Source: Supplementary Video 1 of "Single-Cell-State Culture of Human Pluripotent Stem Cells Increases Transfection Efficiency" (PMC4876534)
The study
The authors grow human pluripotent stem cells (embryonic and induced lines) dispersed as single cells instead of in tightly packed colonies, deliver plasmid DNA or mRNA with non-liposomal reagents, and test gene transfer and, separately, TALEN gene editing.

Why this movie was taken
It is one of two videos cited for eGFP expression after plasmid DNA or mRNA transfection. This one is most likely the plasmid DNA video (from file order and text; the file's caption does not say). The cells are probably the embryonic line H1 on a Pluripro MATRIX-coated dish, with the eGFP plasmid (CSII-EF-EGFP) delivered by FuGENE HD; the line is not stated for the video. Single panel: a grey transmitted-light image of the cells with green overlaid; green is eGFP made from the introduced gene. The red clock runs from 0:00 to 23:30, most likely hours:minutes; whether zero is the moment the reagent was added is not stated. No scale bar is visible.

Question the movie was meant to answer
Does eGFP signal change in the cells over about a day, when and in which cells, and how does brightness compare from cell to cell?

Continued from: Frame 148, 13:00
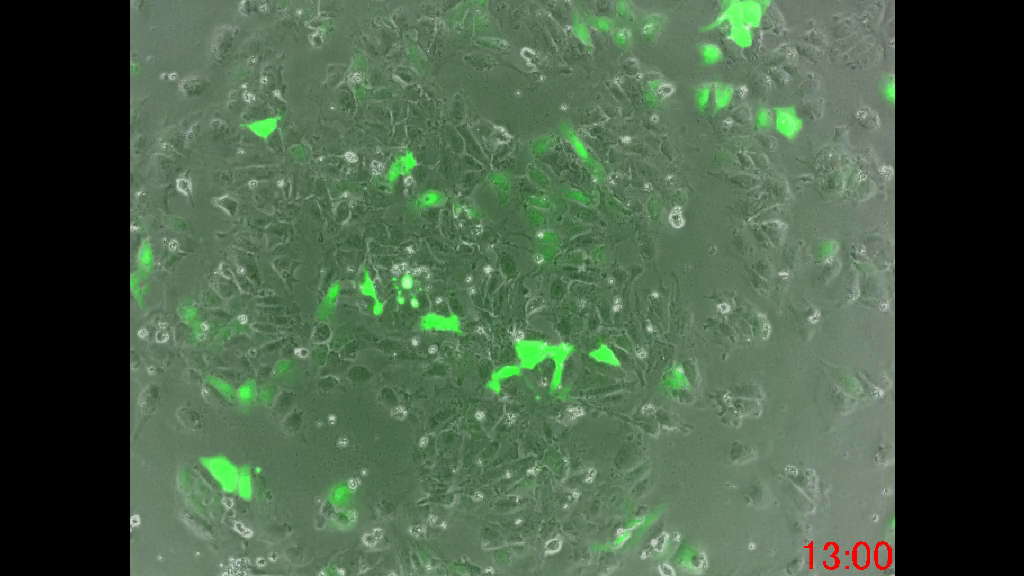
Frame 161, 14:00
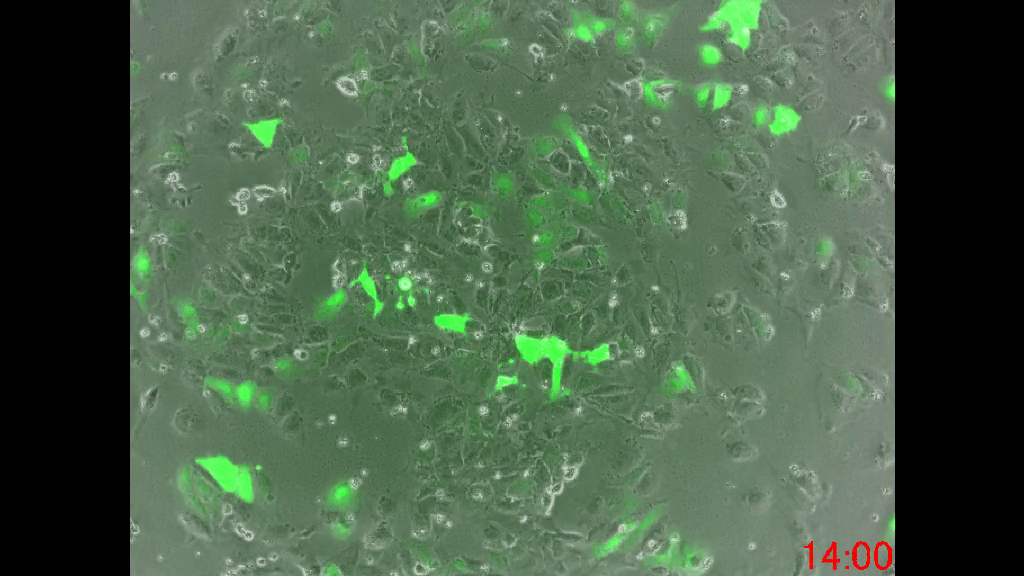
High expressors are changing contacts and shape while eGFP keeps accumulating elsewhere. By 13:30 the low pair's lower cell has parted from its neighbour, leaving eGFP-filled beads between them; by 14:00 it is smaller and has a refractile rim. A boundary had marked it as a separate cell, so it has lost contact and is now contracting or beginning to die. On the other side, the wedge-shaped expressor reaches a narrow process toward the remaining cells by 13:30, then becomes compact and ragged by 14:00, as protrusion followed by contraction would produce.

The dead triangular cell's fragments still hold eGFP, consistent with largely intact membranes. Its partner remains attached as a broad block that becomes wedge-shaped. On the dead cell's other side, the left-hand starter is a long, two-lobed expressor drawing out sharp processes.

The top-edge group and a cell near the upper-right expressors brighten by 14:00, so protein synthesis continues. At upper left, a contracting dark cell at 13:00 gives two adjoining bodies at 13:30, which become irregular and lobed, through daughter respreading or blebbing.

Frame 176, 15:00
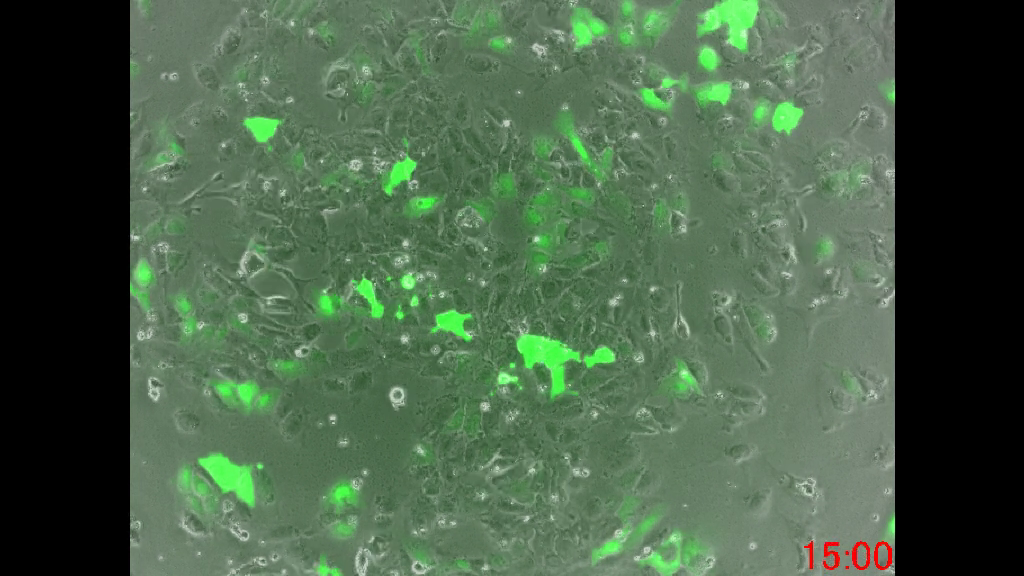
The cell layer is being remodelled quickly on the left of the cluster while expressors hold or add eGFP. A refractile dark group there becomes a knobbly row with a long process by 14:30. By 15:00 slender spindles lie nearby and the row is gone, suggesting respreading and migration, though detachment is possible. Below it, cells form a smooth, curved boundary around a clear area, either a thin spreading lamella or a gap whose edge is held under actomyosin tension.

On the left of the dead triangular cell, the left-hand starter shortens from a long spindle into two broad lobes, probably through partial adhesion release. The expressor farther left changes from diffuse and elongated to compact and bright by 14:30, so thicker cytoplasm may explain much of its gain. The dead cell's original partner, on its other side, broadens and draws out thin processes, so it stays well attached.

The ragged wedge becomes smooth and two-lobed by 14:30, making its contraction look survivable. The low pair's separated lower cell keeps shrinking into a refractile remnant, which favours death. A large rounded cell without clear eGFP also shrinks from 14:30 to 15:00, possibly dying.

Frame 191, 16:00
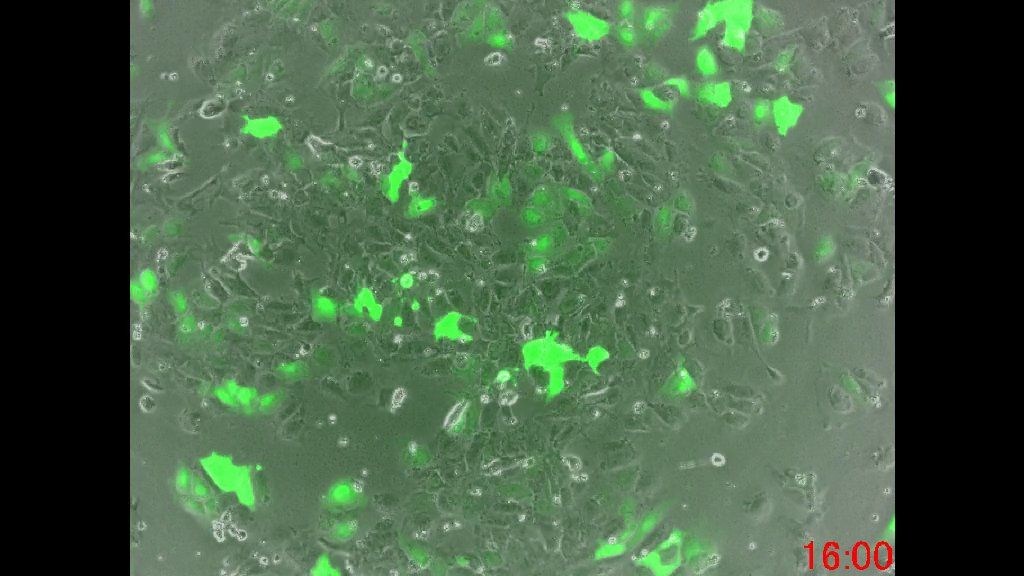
Expressing cells keep making eGFP while changing their grip on the matrix. Two adjoining top-edge expressors, still distinct at 15:00, become bright enough by 15:30 to merge into one saturated outline. A far-left expressor shows two bright lobes, and flat cells in the upper left are easier to see, so some gain is probably compaction and some new protein. The left-hand starter stays two-lobed at 15:30, then shortens sharply by 16:00, as further adhesion release would produce. The dead triangular cell's partner keeps its broad, spread shape. The low pair's lower cell rounds into one small refractile body, favouring death.

Left of the cluster, the smooth curved boundary persists at 15:30 but is gone by 16:00, with its refractile cell crumpled and the clear area less sharply edged. Either a lamella collapsed or neighbours are closing a gap.

Near the low pair, a bright spindle appears at 15:30 beside a weak expressor, probably a contracting cell. The shrinking dark cell becomes irregular, then oval, leaving death unproven. New round bodies on the right could be mitotic or detaching.

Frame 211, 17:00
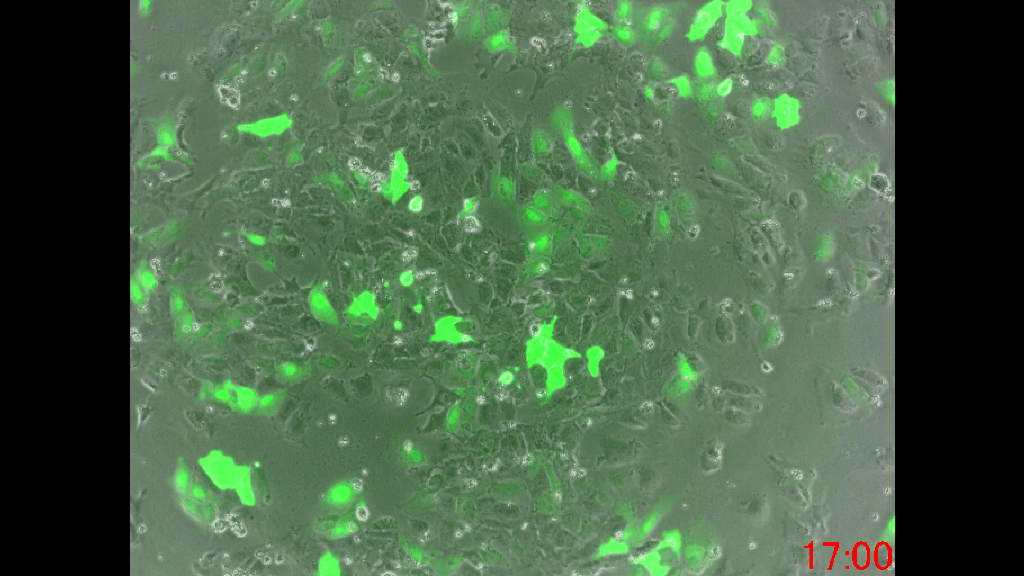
Strong expressors are diverging between recovery and rounding, so high eGFP alone still does not predict fate. The left-hand starter spreads from two lobes into a broad triangle with a fainter, thin skirt by 17:00, so its adhesion release was reversible, and the dead triangular cell's partner has stayed spread throughout. The compact expressor farther left lengthens without obvious dimming. In contrast, the flat expressor below the narrow one in the cluster's upper left is a bright ball by 16:30, then smaller and refractile-rimmed by 17:00. Mitotic rounding is possible, but continued shrinkage makes detachment or early death at least as likely. A flat expressor at the upper right also gives way to a small refractile body.

The wedge loses its bridge to the low pair by 16:30 but keeps its eGFP, so only the contact is lost. The bright spindle nearby flattens over the weak expressor, while the oval dark cell breaks into beads, now favouring death. Right of the cluster, a round dark body at 16:00 becomes two adjoining cells by 16:30 and flat cells by 17:00, which fits mitosis. On the left, a small, compact eGFP-filled body stands out where signal was diffuse, probably through contraction as well as synthesis.

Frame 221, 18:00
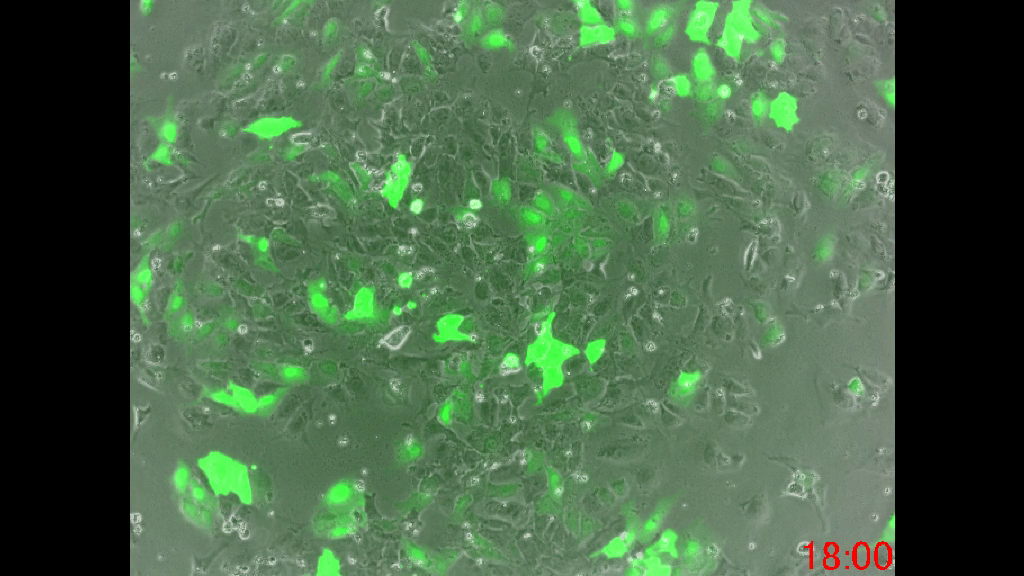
Failure to respread is beginning to separate dying expressors from those that are only contracting. The small ball below the narrow expressor in the cluster's upper left is still single and rounded 90 minutes after it appeared. That makes mitosis less likely and favours death or detachment. To its right, a patchy expressor condenses into a similar small bright body by 18:00, and a weak, flat cell at the far right shrinks to a brighter point. Compaction probably explains much of these gains.

The wedge, by contrast, flattens from two lobes into a pointed leaf by 17:30 and holds it, so its adhesions have recovered. The left-hand starter narrows again to a block, so its spreading was temporary, while the dead triangular cell's partner keeps its broad shape. Between them, a dark cell contracts into a bright-rimmed spindle, and nearby eGFP-filled fragments draw together, perhaps pulled by moving neighbours; engulfment is not visible.

At the top edge, the saturated outline resolves into two adjoining expressors by 18:00. Two were distinct there at 15:00, so overlapping cells separating is more likely than division. Flat cells right of centre stay dimly positive, far below the leaders.

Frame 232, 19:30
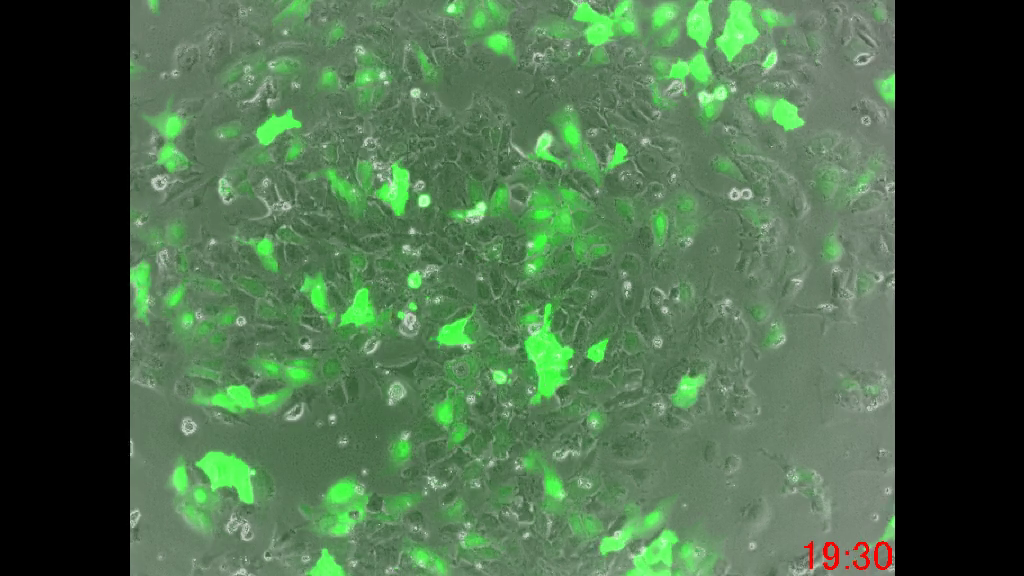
Expressors are still adding eGFP while division and death proceed among their neighbours. Cells beside the narrow upper-left expressor and in the lower-centre cluster brighten without shrinking much, so synthesis is still exceeding loss.

To the right of the cluster, a flat dark cell contracts at 18:30, is round at 19:00 and is two equal, touching bodies by 19:30, a very clean sign of mitosis, though chromosomes are not visible.

An expressor in the upper centre becomes a refractile body with an eGFP-filled tail by 19:30; it has probably pulled back onto its last adhesions, before either division or death. An upper-right expressor contracts into a refractile body from 19:00. The ball below the narrow upper-left expressor remains round after three hours, further favouring death, and the shrunken lower cell of the low pair stays beaded. The low pair's larger outline draws in its side arms. The left-hand starter respreads into a triangle, and the dead triangular cell's partner stays spread and extends a thin process.

Beside the eGFP-filled fragments, a round refractile cell appears at 19:00 as the dark spindle disappears, then turns ragged. It may be the spindle after contraction; engulfment remains unproven. At the far right, a compact eGFP signal dims slightly as its cell broadens, probably through thinning.

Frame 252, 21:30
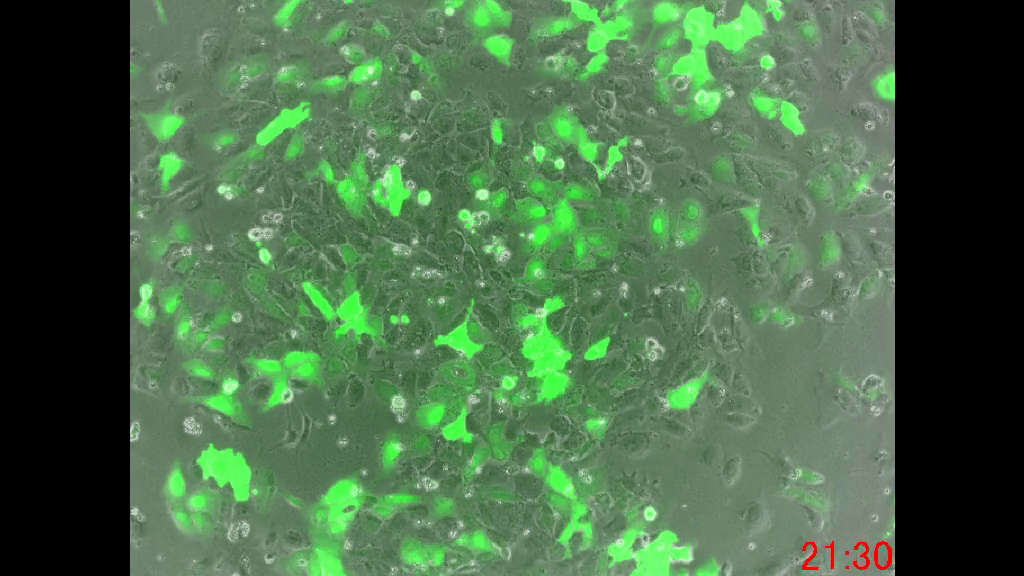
Death is now claiming several expressors while survivors keep building up eGFP. In the upper centre, where an expressor had turned refractile, a bright spindle is spread at 20:00–20:30, then gives separate, rounded eGFP-filled balls joined by a thread at 21:00. That looks like apoptotic fragmentation, though detachment could contribute. In the left-central cluster, an elongated expressor segments at 20:00, shortens with trailing beads by 20:30 and ends as a refractile ball. The upper-right expressor that contracted at 19:00 is a single ball from 20:00, and the ball below the narrow upper-left expressor is still round after five hours, which makes mitosis very unlikely.

Survival is just as visible. A moderately bright cell below the centre intensifies into a sharp triangle by 21:30 while still spread, so synthesis probably contributes. The left-hand starter stays spread with a ragged edge beside another expressor, and its left neighbour becomes a rod. The dead triangular cell's partner draws out thin arms but stays attached. The equal bodies to the right flatten into spread cells between 20:00 and 20:30, completing the mitotic sequence. The larger eGFP-filled fragment vanishes by 20:30, through detachment or engulfment, while the two small ones persist.

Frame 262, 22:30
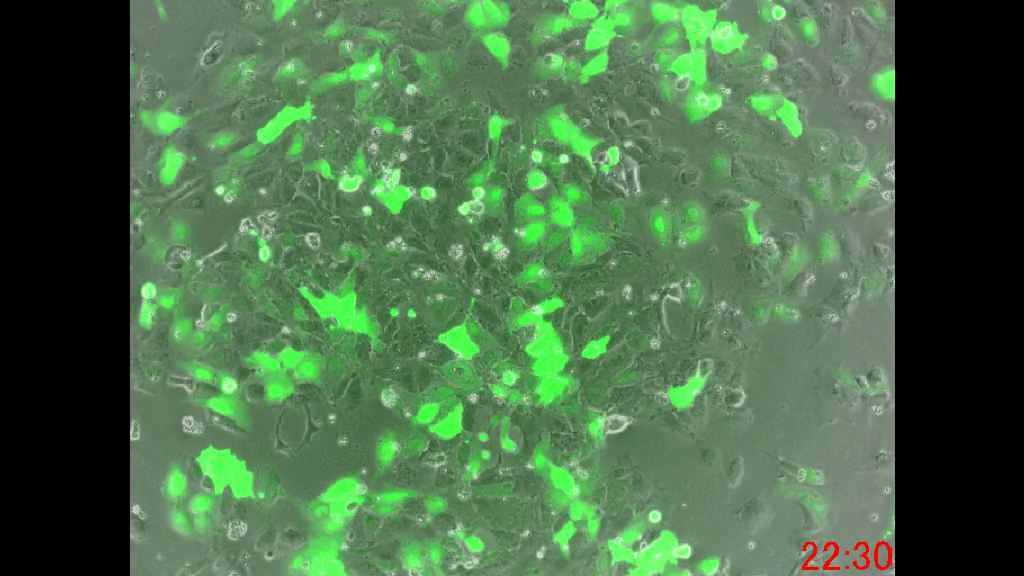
Contraction is now reshaping many expressors, including some of the earliest. At the upper right edge, the saturated outline that includes the first pair draws back from its surroundings by 22:00 and carries a rounded, refractile body by 22:30. An upper-right ball that had been round since 20:00 begins to lose eGFP by 22:30. Right of the low-centre pair of expressors, patchy flat signal gives way by 22:30 to bright beads and a curved, eGFP-filled body, suggesting retraction and fragmentation, possibly early apoptosis.

In the left-central cluster, a flat expressor becomes a compact, refractile-rimmed body between 22:00 and 22:30. Its brightening is probably mostly compaction; mitotic rounding and early death remain open, as they do for an expressor in the upper centre that rounds by 22:00 and is compact at 22:30. The nearby V-shaped pair of processes thins, then leaves a refractile remnant.

The left-hand starter touches its rod-shaped neighbour by 22:00, and the two form one jagged outline by 22:30. This is probably contact or overlap; saturation hides any boundary, so fusion cannot be inferred. The dead triangular cell's partner and the triangle below the centre stay attached.

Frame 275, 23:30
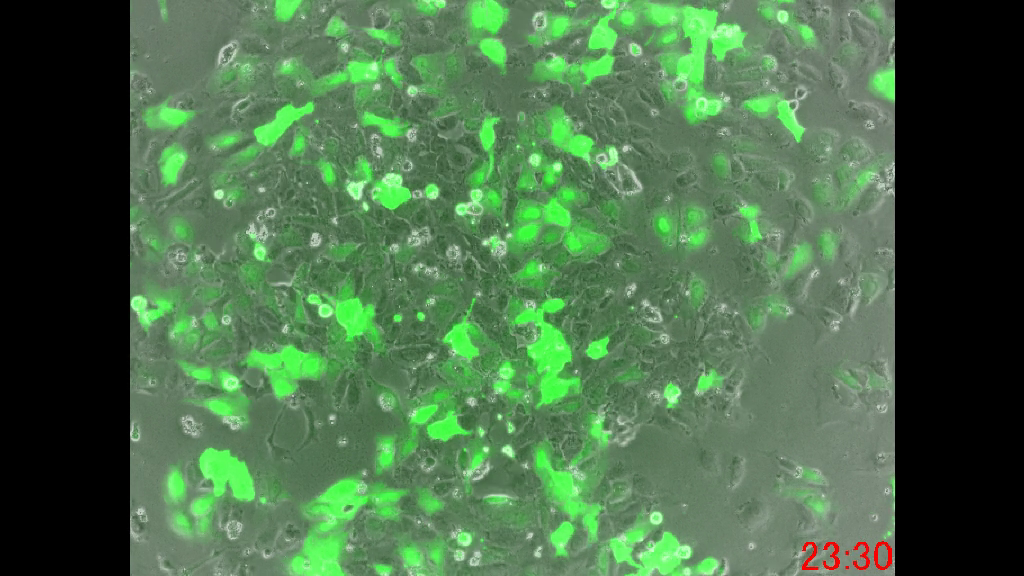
Expressors keep building eGFP in this last hour, while cell loss takes away some of the brightest. In the cluster's upper left, a faint elongated cell is clear by 23:00 and bright by 23:30 while still spread, so synthesis probably contributes.

The upper-centre expressor that was compact at 22:30 is two adjoining bodies at 23:00 and two flatter, eGFP-filled cells by 23:30, the best sign here of an expressor dividing and sharing its protein. The rod beside the left-hand starter contracts at 23:00 into two unequal refractile balls by 23:30, which argues against fusion and favours fragmentation; the starter itself and the dead triangular cell's partner remain attached. At the cluster's lower right, a strong expressor separates into two bodies by 23:00, and the larger shrinks into a refractile-rimmed remnant, so retraction or death is likelier than division. The left-central rimmed body shrinks raggedly, also favouring death. The upper-right ball has lost about half its eGFP signal since 22:00 while still present, as expected if a dead cell's membrane becomes leaky.

From almost no clear eGFP, onset has been staggered over hours, leaving saturated, dim and dark neighbours. This fits unequal delivery and access of the introduced template, with later synthesis, compaction and death widening the spread.

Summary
Single human pluripotent stem cells turn introduced DNA or mRNA into eGFP, each on its own schedule, while they crawl, round up, divide and die. For plasmid, known steps are particle uptake, endosomal escape, nuclear entry, transcription, translation and chromophore maturation; the movie shows only the resulting eGFP. At 0:00 the attached cells have almost no clear signal. Two adjoining cells, probably sisters from a cell that rounded at 2:00, are faint at 4:00 and convincing by 4:30–5:00. More cells join by 6:30–9:00, and by 11:00 bright, dim and dark cells lie side by side. New starters keep appearing, although the area with any detectable signal changes little after 22:00. Gain in cells that stay spread points to protein synthesis outpacing loss; compaction probably adds to it elsewhere. Dark cells divide throughout, with likely examples at 1:00–2:00, 4:30–5:30, 10:30–11:00 and 18:30–20:00, and one expressor probably divides at 22:30–23:30. From about 12:00 some strong expressors shrink or fragment, probably dying, while equally bright neighbours persist.

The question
Yes, eGFP changes. Signal detectably above background covers about 0.2% of the field at 5:00, 6% at 11:00, 22% at 17:00 and 41% at 23:30, haloes included. Onset is staggered among scattered cells and small groups, in spread cells of varied shape, and many cells stay dark. Brightness differs widely between neighbours throughout. The paper's second video looks different: signal comes up dimly across many cells and changes little after about 17:00, with very few bright cells. Expression from mRNA is known to be earlier and more homogeneous than from plasmid (PMC4169511), so the contrast supports plasmid here and mRNA there, although display scaling may differ. Timing is answered clearly, but which cells and how bright only partly. The first leaders reach the display ceiling by about 8:00, haze hides weak onset, and compaction raises brightness without synthesis. Without an untransfected control, cell counts or a stated addition time, efficiency and true delay cannot be measured.

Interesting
The first two expressors switch on together about two hours after the likely division that made them. In HeLa and U2OS cells, an EF1α-driven plasmid was expressed only after mitosis, typically 2–5 hours after chromosome segregation and in both daughters (PMC8776997). Mitosis may therefore set onset here too. Confidence is moderate for this pair and low for others, since the left-central pair shows no clear parental division and lineages at lower left mix. Nuclear labelling, lineage tracking, fluorescent DNA and a cell-cycle block would test it.

The triangular expressor fragments by 12:00, yet two small eGFP-filled bodies remain at 23:30, so membranes probably stayed sealed and neighbours cleared them slowly. Another rounded expressor loses about half its signal between 22:00 and 23:30 while still present, as if its membrane became leaky. Apoptotic cells that are not cleared are known to progress to such secondary necrosis (PMC8720079). Confidence is high for persistence, moderate for apoptosis, low to moderate for leakage. Annexin V, a caspase reporter and a membrane-impermeant dye would test this.

Equally bright cells meet different fates. The triangular cell dies, its partner stays spread to the end, the starter on its other side contracts and respreads repeatedly but stays attached, and the lower cell of the low pair loses contact and shrinks. Failure to respread therefore marks death better than eGFP level does. Human pluripotent cells are sensitive to ROCK activity when dissociated (PMC10787008), so contraction could contribute. Confidence is low to moderate. Tracking unsaturated eGFP with and without a ROCK inhibitor, alongside mock-transfected cells, would test it.

